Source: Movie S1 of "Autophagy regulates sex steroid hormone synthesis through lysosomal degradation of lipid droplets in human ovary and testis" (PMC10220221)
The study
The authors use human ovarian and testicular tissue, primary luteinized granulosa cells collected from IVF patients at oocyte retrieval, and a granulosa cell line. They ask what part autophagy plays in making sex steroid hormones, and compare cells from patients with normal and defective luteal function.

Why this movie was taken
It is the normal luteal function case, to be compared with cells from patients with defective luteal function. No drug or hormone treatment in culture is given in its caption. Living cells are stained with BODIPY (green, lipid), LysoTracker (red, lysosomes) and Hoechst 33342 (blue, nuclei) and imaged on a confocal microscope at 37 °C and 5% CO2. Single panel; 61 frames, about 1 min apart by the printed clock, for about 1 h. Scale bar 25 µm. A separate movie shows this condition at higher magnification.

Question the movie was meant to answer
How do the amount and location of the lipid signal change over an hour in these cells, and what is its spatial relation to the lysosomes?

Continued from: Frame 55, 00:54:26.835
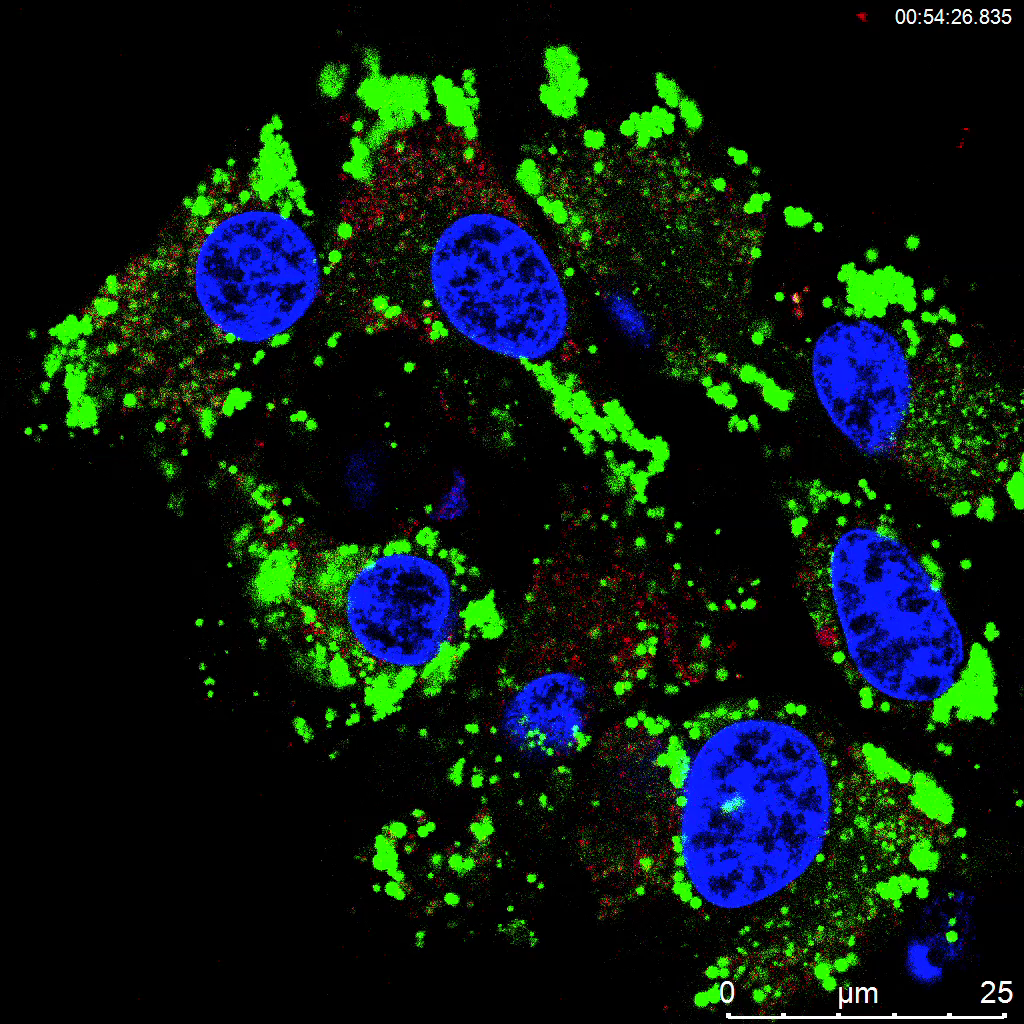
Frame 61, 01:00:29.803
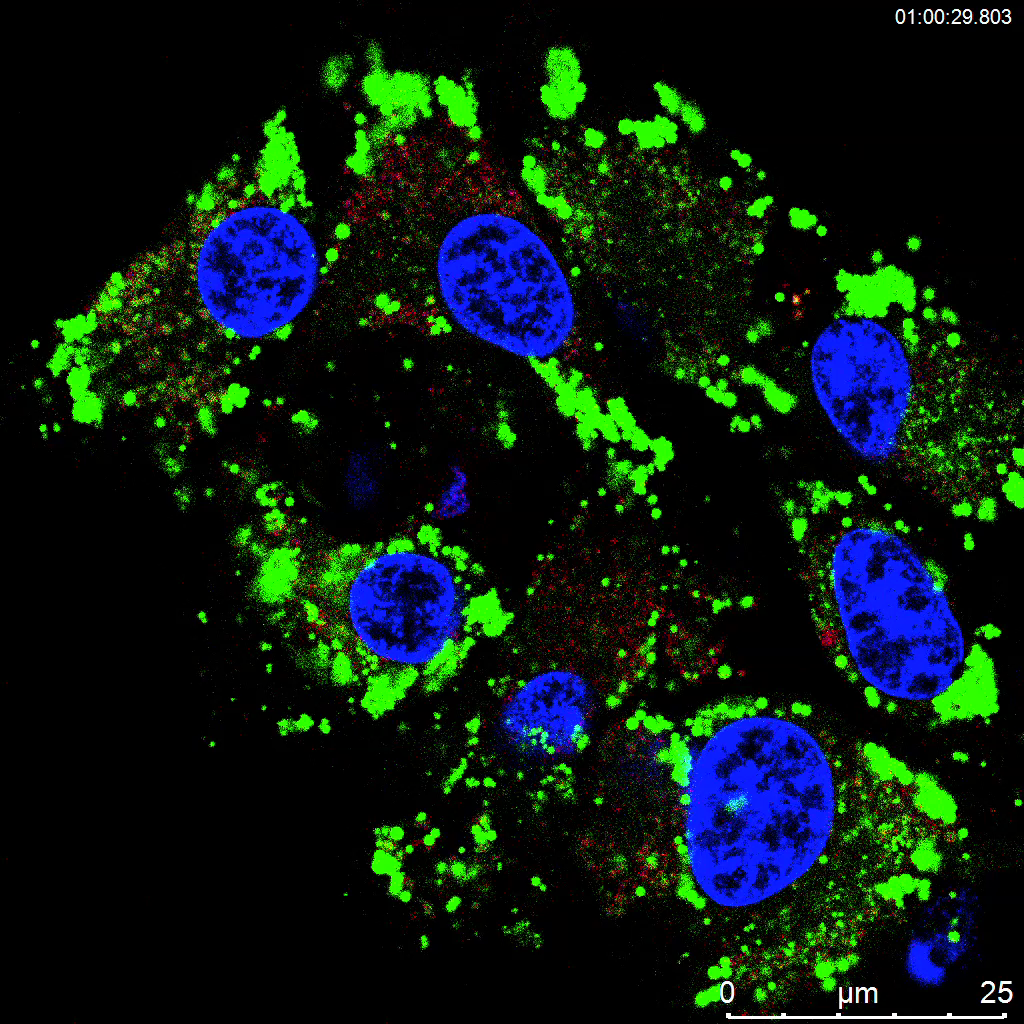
The cells end the hour with their large lipid stores still in marginal clusters. BODIPY signal is flat, so no general loss shows, though balanced storage and use would look the same, and saturation hides small changes. The clusters shift only slightly, while in the dark central region a diffuse BODIPY patch resolves into a small droplet group, more likely regrouping or a change in depth than new lipid synthesis.

The upper cell's narrow nucleus dims steadily until almost gone, completing its passage out of the section while neighbouring nuclei keep their shape.

In the cell below the hook, acidic compartments become slightly finer and weaker, continuing a slow fall in LysoTracker signal that bleaching or depth could cause, so it need not mean fewer lysosomes. The mixed Hoechst and LysoTracker body in the dark region brightens a little further without changing character.

Across the hour, large droplets stay mostly apart from acidic compartments, while the upper-left cell's fine puncta go from mostly LysoTracker to LysoTracker plus BODIPY and stay that way. Small-scale lipophagy is compatible with this, as is slow dye entry into lipid already inside lysosomes, and no delivery of a droplet was seen. Testing it would need lipophagic flux measurements, for example with lysosomal acid lipase blocked.

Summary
Luteinized granulosa cells store cholesterol as esters in lipid droplets. Neutral lipases or lysosomal acid lipase release it, and mitochondria begin converting it to progesterone. These cells start with droplet clusters mostly at their margins and weak acidic puncta around the nuclei. All three stains then strengthen. LysoTracker doubles within five minutes, climbs to about 40 minutes and eases slightly; Hoechst more than doubles in a nucleus whose outline stays put; and BODIPY rises until about 45 minutes. Much of the gain is therefore probably dye still loading. Depth adds to it: between six and seven minutes one jump cuts BODIPY by a quarter and shrinks the nuclear profiles, and from 8 to 30 minutes nuclei enter or leave the section. Real storage is not excluded. Between 30 and 38 minutes, droplets in the central cell join into a hook that largely holds, so some regrouping is likely. From 38 to 60 minutes, one upper nucleus shrinks and fades as it leaves the section, while the marginal stores persist. The cells show no general loss of lipid; balanced storage and use would look the same.

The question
Partly answered. BODIPY signal rises about fourfold, some 70% of it by 30 minutes, and is nearly flat after 45. Large droplets remain mostly marginal, while fine signal grows among the perinuclear puncta. The large droplets stay mostly apart from LysoTracker-stained compartments. The clearest change in spatial relation is in fine puncta: in the upper-left cell, LysoTracker puncta progressively gain BODIPY from about 14 minutes and keep it to 60. This fits small-scale lipophagy, but no droplet is seen entering a lysosome, and slow dye entry into existing lysosomal lipid would look similar. In porcine granulosa cells, chloroquine lowers progesterone, and knocking down autophagy genes prevents FSH from reducing droplets (PMC7921800), so the route is plausible. In the companion movies, the defective-function field shows almost no such fine overlap, while one field with chloroquine plus hCG shows more, as expected if lysosomes hold undegraded lipid. Those are single fields, and depth, saturation and dye loading prevent a reliable measure of lipid amount.

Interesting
1. The largest nucleus carries a BODIPY-positive spot from 0 to 60 minutes, dimming late. It starts at a notch in the nuclear edge and lies several micrometres inside the outline by 38 minutes, as the profile widens. A cytoplasmic droplet in a nuclear fold is favoured, but a nuclear lipid droplet is possible; confocal imaging alone could not separate these in earlier work (PMC3849021). Persistence is fairly certain, location is not. Z-stacks with a lamin label, or electron microscopy, would decide.

2. Neighbouring cells differ: the cell below the hook is rich in acidic puncta, while the upper-right cell has dense fine BODIPY signal. They may differ in luteinization stage or in granulosa or theca origin. The contrast is moderately certain, its cause speculative. Whole-cell volumes followed by staining for StAR, CYP11A1 and CYP17A1 would test it.

3. A Hoechst-positive body at the lower right becomes a notched crescent by 30 minutes and persists. It could be a leukocyte's lobed nucleus or a dying cell's condensed chromatin; changing depth may shape it. Confidence is low. CD45, annexin V and caspase-3 reporters would distinguish these.

